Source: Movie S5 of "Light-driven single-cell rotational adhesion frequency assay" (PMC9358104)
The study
The authors use two focused lasers, 785 nm to trap and 532 nm to heat a light-absorbing gold-coated substrate, to hold a single cell close to a ligand-coated surface and drive it to rotate out of plane. They use this to study how cell-surface receptors bind the ligand under shear.

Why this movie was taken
It illustrates how a trapped cell's behaviour is turned into a signal over time. The cell is a yeast, probably over a substrate coated with concanavalin A, which binds mannosides on the cell surface; strain and coating are not stated for this movie. It is label-free optical imaging. After a title card, the upper left panel shows the cell, the upper right a black-and-white image (apparently a thresholded version; not explained), and the lower panel plots image intensity (a.u.) against time, 0 to 40 s. The clock above the images is in seconds; the movie is labelled real time. No scale bar.

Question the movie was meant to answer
How does the trapped cell behave over time near the coated surface, and how does the image intensity relate to its motion?

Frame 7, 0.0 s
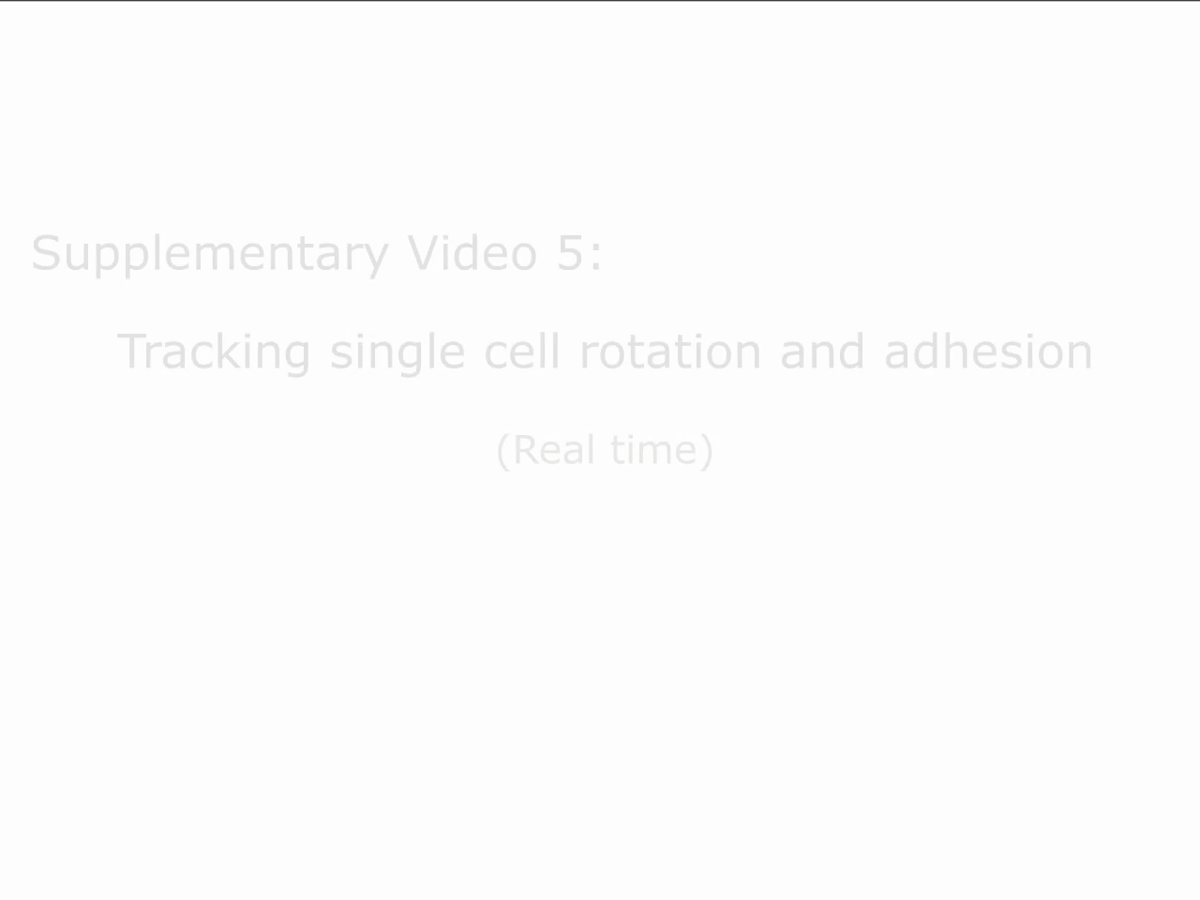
The system is a single yeast cell held just above a surface that its own wall can stick to. The wall's outer layer is made of mannoproteins, whose mannose-rich chains are the natural targets of concanavalin A, the lectin that probably coats the substrate here. Each sugar-lectin bond is weak and reversible, so in general firm attachment needs several bonds to form before the first ones break. The 785 nm laser traps the cell, and 532 nm heating of the gold-coated substrate helps drive it to roll out of plane, so successive patches of wall sweep past the lectin under shear. Rotation should continue while few bonds hold, and stall when enough bonds resist the driving torque; release would let it resume. The turning is imposed by light, since yeast has no motility of its own. A budded or otherwise asymmetric cell would present a changing profile as it turns, which is presumably how image intensity can report rotation, with a flat trace suggesting arrest, though loss of drive could also flatten it.

The cell's state is still unknown: this frame holds only the title, which promises rotation and adhesion tracked in real time, so neither has yet been shown.

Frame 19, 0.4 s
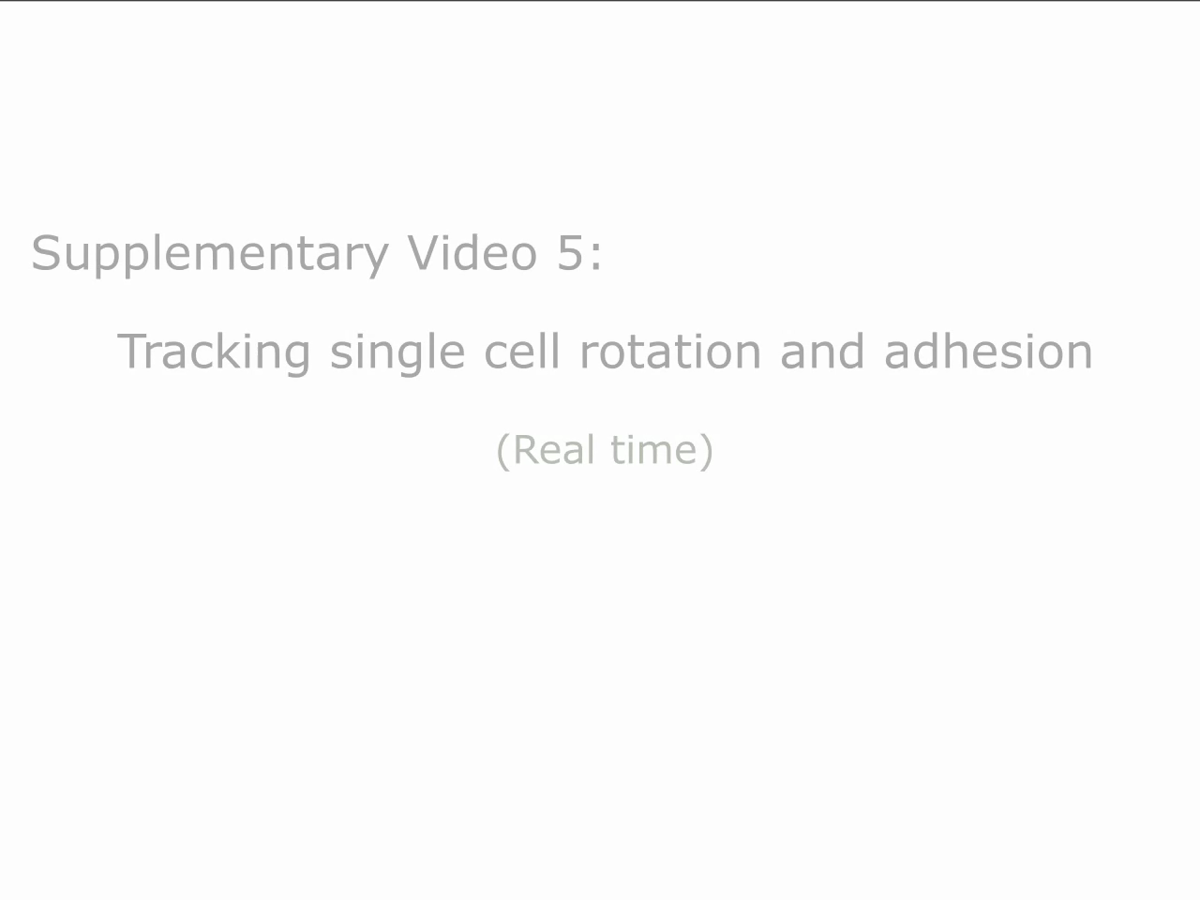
The yeast cell has not yet appeared, so its rotation, its contact with the substrate and any bonding to the lectin are all still unobserved; only the title card has become more legible. The earlier note's picture of a cell rolling over a sticky surface therefore remains an expectation, neither supported nor weakened.

The title's "real time" would matter for the biology to come, if it holds: pauses and turns would last on screen as long as they did for the cell, although a clock on the images would be the safer measure. A stall is then the time the wall stayed held against the drive. That dwell would reflect a whole group of mannose-lectin bonds breaking and re-forming, so it probably cannot be taken as the lifetime of a single bond.

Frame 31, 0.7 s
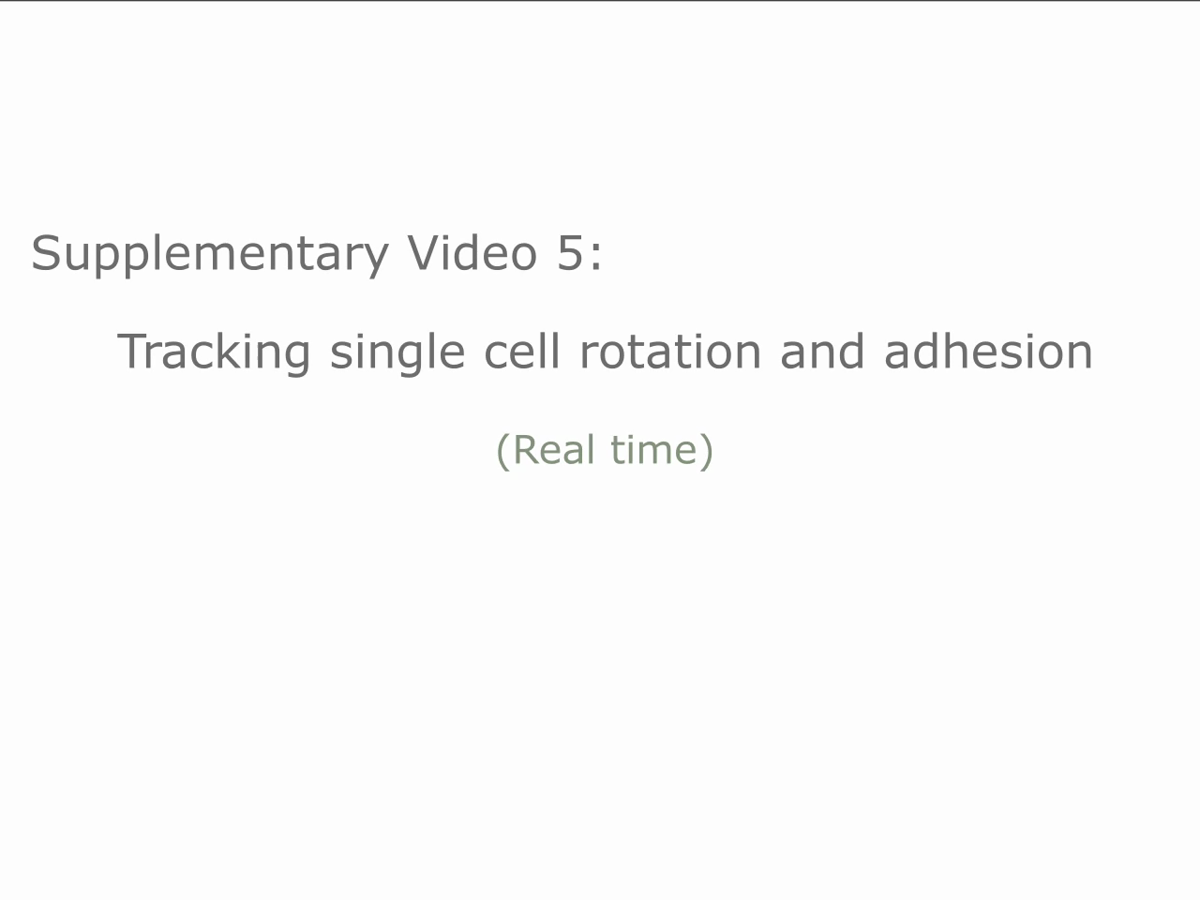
The yeast cell is still out of view, with only the title card showing, so this interval says nothing about whether it is turning, touching the substrate or bound to it. The earlier expectations stand untested.

The title's pairing of rotation and adhesion in a single cell does suggest what to watch for. One cell that turns repeatedly would bring the same wall patches back to the surface, so stalls recurring at the same orientation would point to a stickier patch or to the cell's shape, for example a bud pressing closer to the substrate. Stalls at varying orientations would fit chance bond formation better. In budding yeast generally, the wall is not uniform: bud scars are rich in chitin, so mannose-lectin bonding could plausibly differ from patch to patch.

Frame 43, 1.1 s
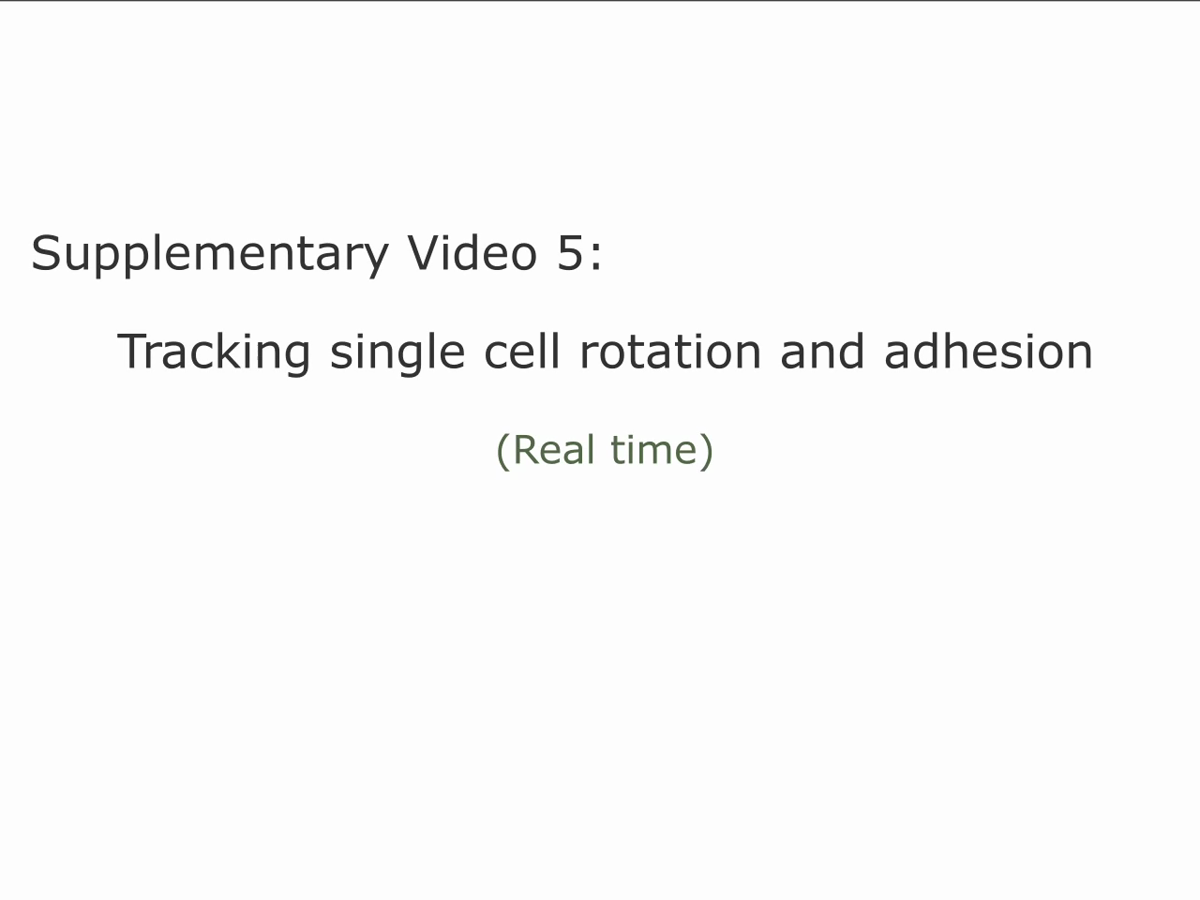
The yeast cell has still not been shown: only the title card is on screen, so this interval gives no evidence about its rotation, its contact with the substrate or any mannose-lectin bonding, and the earlier expectations stand untested.

One further point will help in reading the cell once it appears. Yeast mannans are part of the wall, outside the plasma membrane, and the wall is stiff. Over seconds the cell is therefore unlikely to spread or gather its binding sites the way many animal cells do with mobile membrane receptors. If it does stick, the hold would probably depend mainly on how much wall lies within reach of the lectin and for how long, rather than on an active response by the cell.

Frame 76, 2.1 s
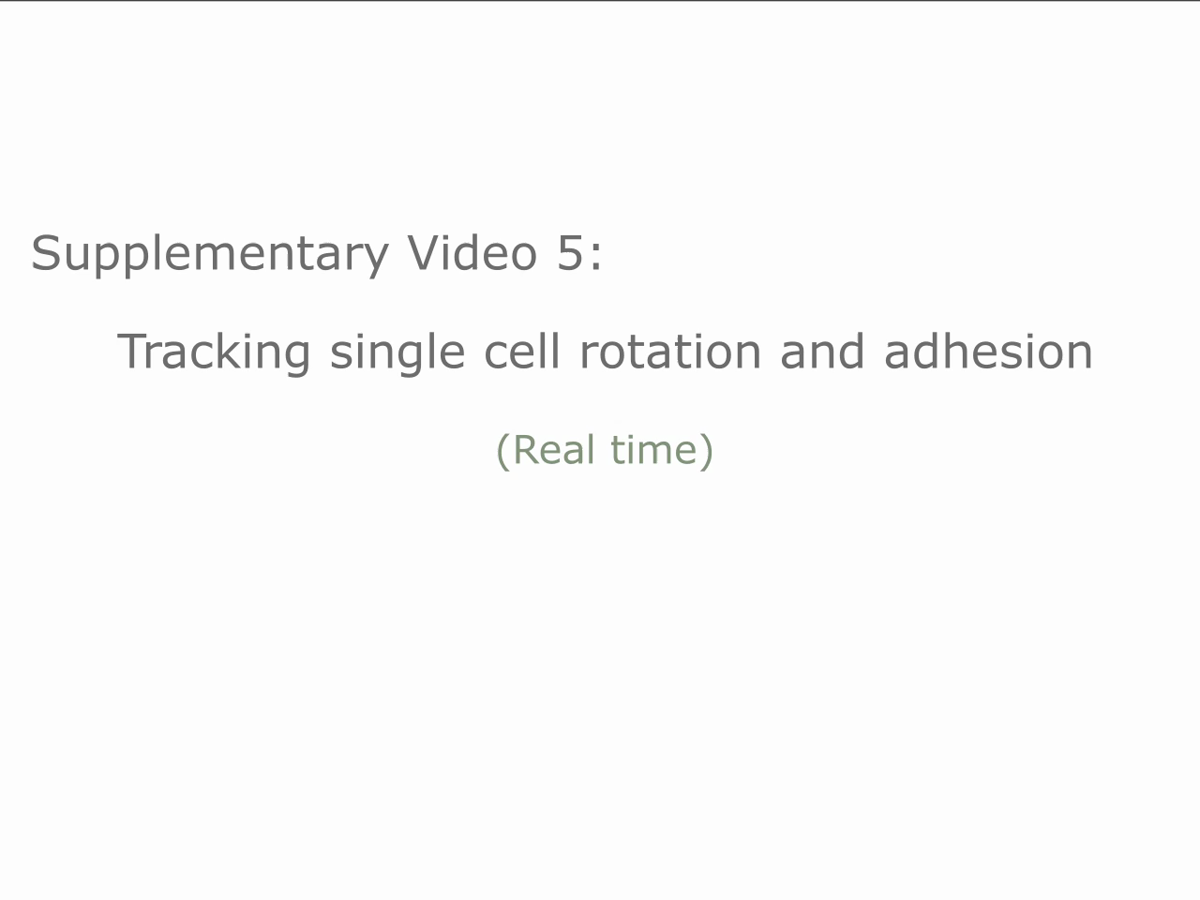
The yeast cell is still out of view, so nothing can be said yet about its rotation, its contact with the substrate or any mannose-lectin bonding. The title card has begun to fade, and no cell has appeared behind it.

When the cell does come into view, its first behaviour will need careful reading, because we do not know how long its wall has already been near the lectin. A cell that is turning at the start would suggest that any bonds present are too few or too short-lived to resist the drive. A cell that is still at the start could be adhered, or simply not yet driven. A change from turning to stillness while the drive stays on would be the more telling evidence for adhesion.

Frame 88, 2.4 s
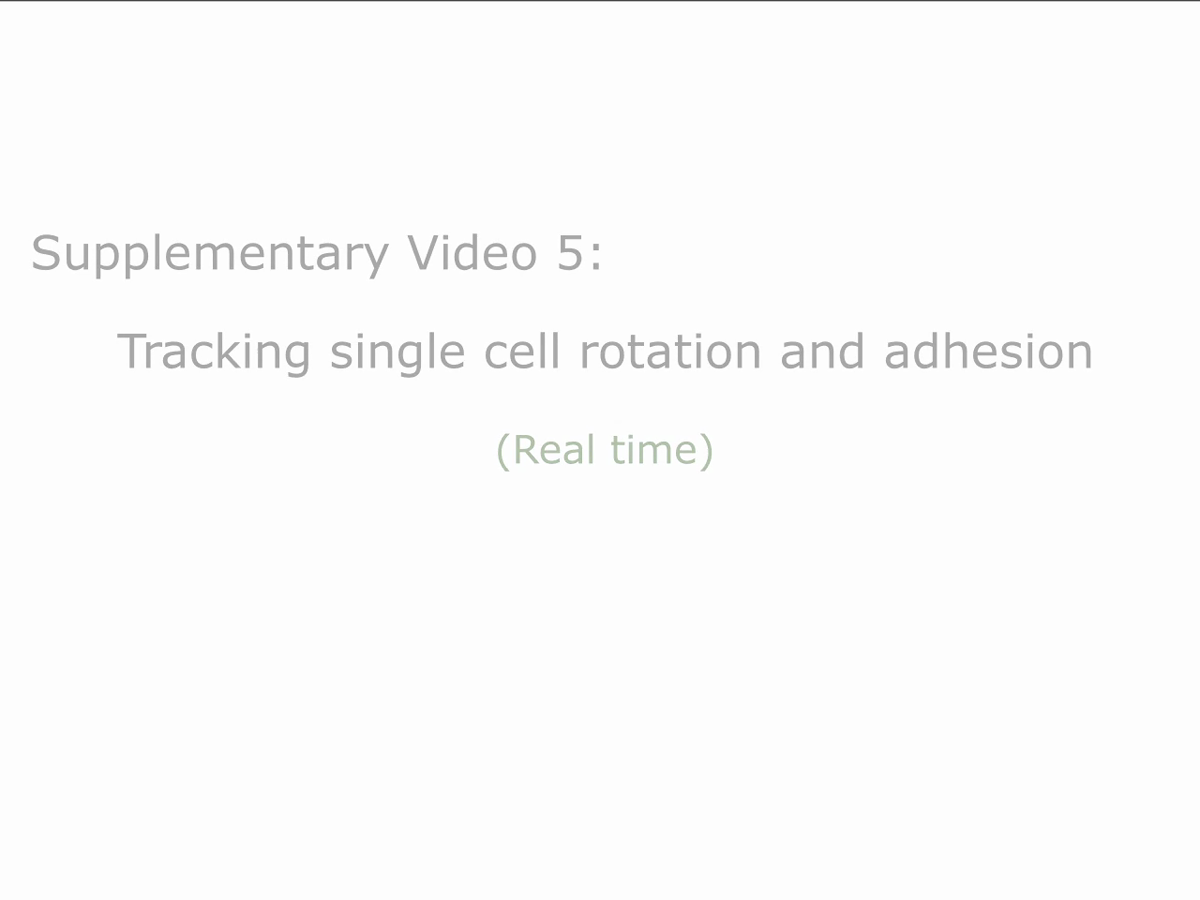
The yeast cell has still not appeared, so its rotation, its contact with the substrate and any mannose-lectin bonding remain unobserved; only the title card has faded further, which says nothing about the cell. The earlier expectations stand untested.

One distinction will matter once the cell is visible. A yeast held in the trap but not bound should still jitter, because water molecules keep buffeting it and the trap acts like a soft spring. A wall tethered by several lectin bonds would probably lose much of that jitter as well as its rotation. A cell that stops turning yet keeps wobbling would therefore fit a loss of drive or a loose tether, while one that stops and goes quiet would fit firmer adhesion, although jitter this small may be hard to resolve in the movie.

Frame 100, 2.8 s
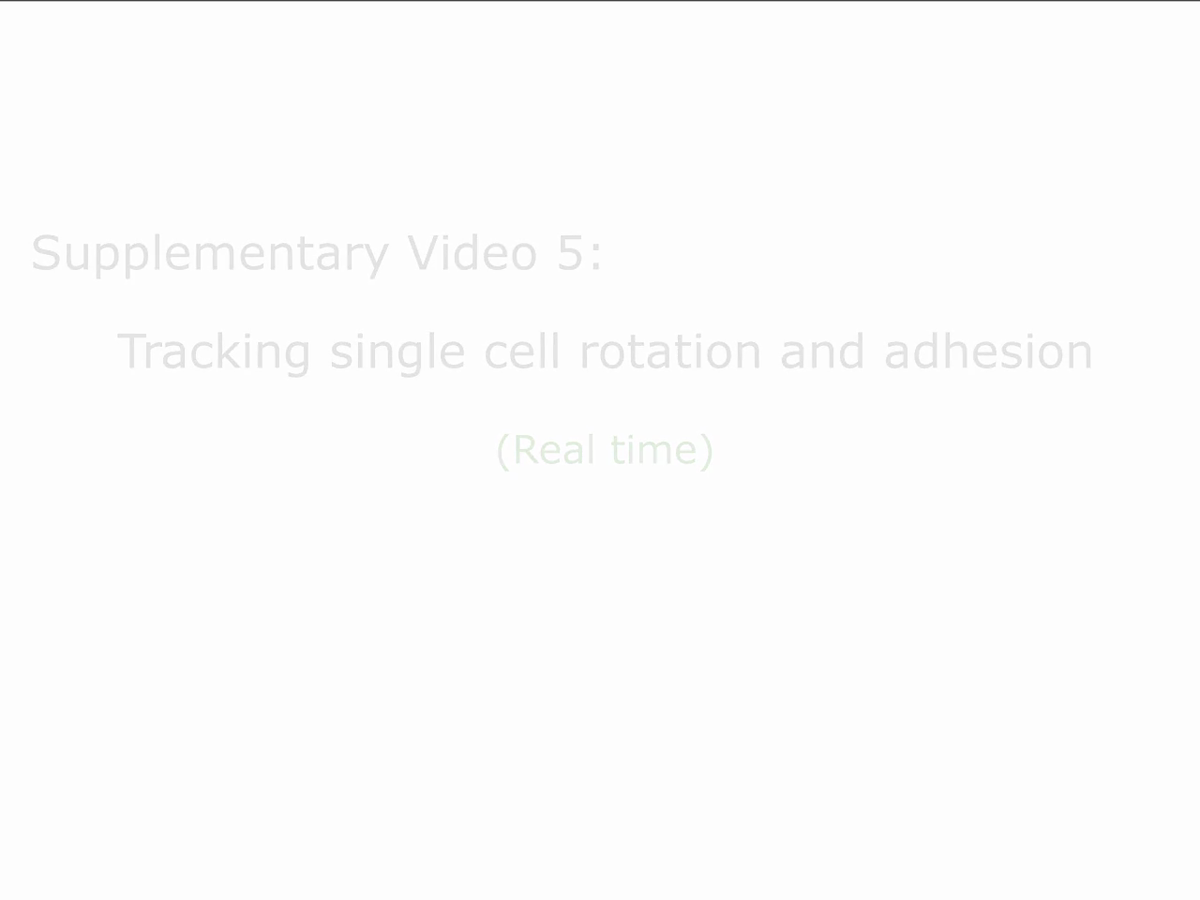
The yeast cell is still not shown: the title card has almost faded out with nothing behind it, so turning, contact with the substrate and mannose-lectin bonding all remain unobserved.

Cell shape will decide how the intensity trace should be read once it starts. An unbudded yeast is often slightly egg-shaped, and rolling end over end it would present nearly the same profile twice per turn, whereas a cell with a bud on one side would more likely repeat once per turn. A nearly round cell, or one rolling about its long axis, could turn while changing the intensity very little. Peaks therefore cannot be counted as full turns until the cell's shape is seen, and a flat trace alone would not prove that the wall is held by the lectin.

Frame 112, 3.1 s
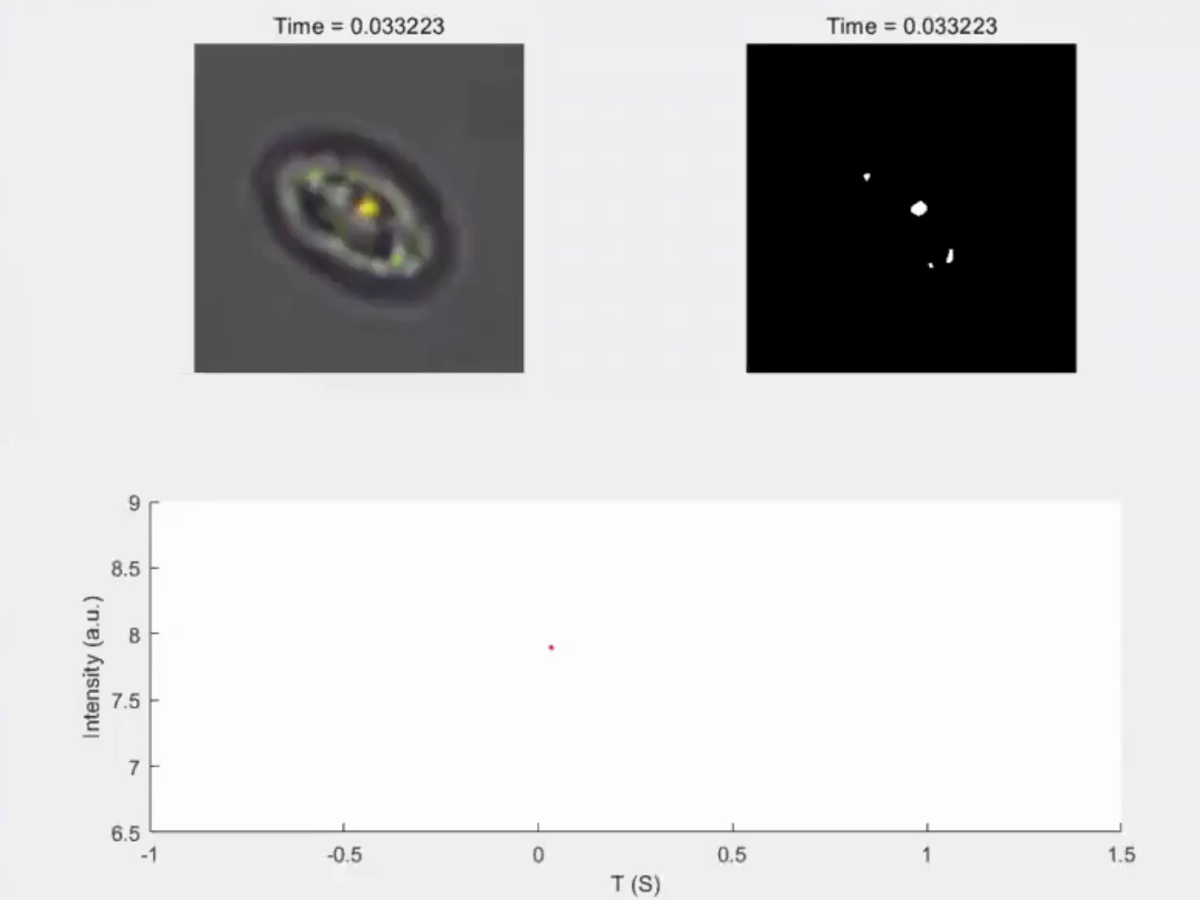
The yeast is now in view, a single elongated cell with no obvious bud, lying with its long axis roughly parallel to the substrate. That posture brings a long strip of wall near the surface and could favour mannose-lectin bonding, but one instant (clock 0.03 s, a single intensity point near 7.9) cannot show whether the cell is turning or held.

Inside the dark rim, a compact bright spot sits near mid-cell, with fainter bright patches toward both ends. These could be refractile contents such as lipid droplets or vacuole edges, light focused by the cell body, or laser light scattered at the trap. The black-and-white image keeps these spots rather than the outline, so the earlier emphasis on profile shape needs correcting: intensity may follow internal structure too, and even a symmetric cell could give one cycle per turn. End-over-end rotation should shorten the outline toward a circle; rolling about the long axis should mainly rearrange the spots.

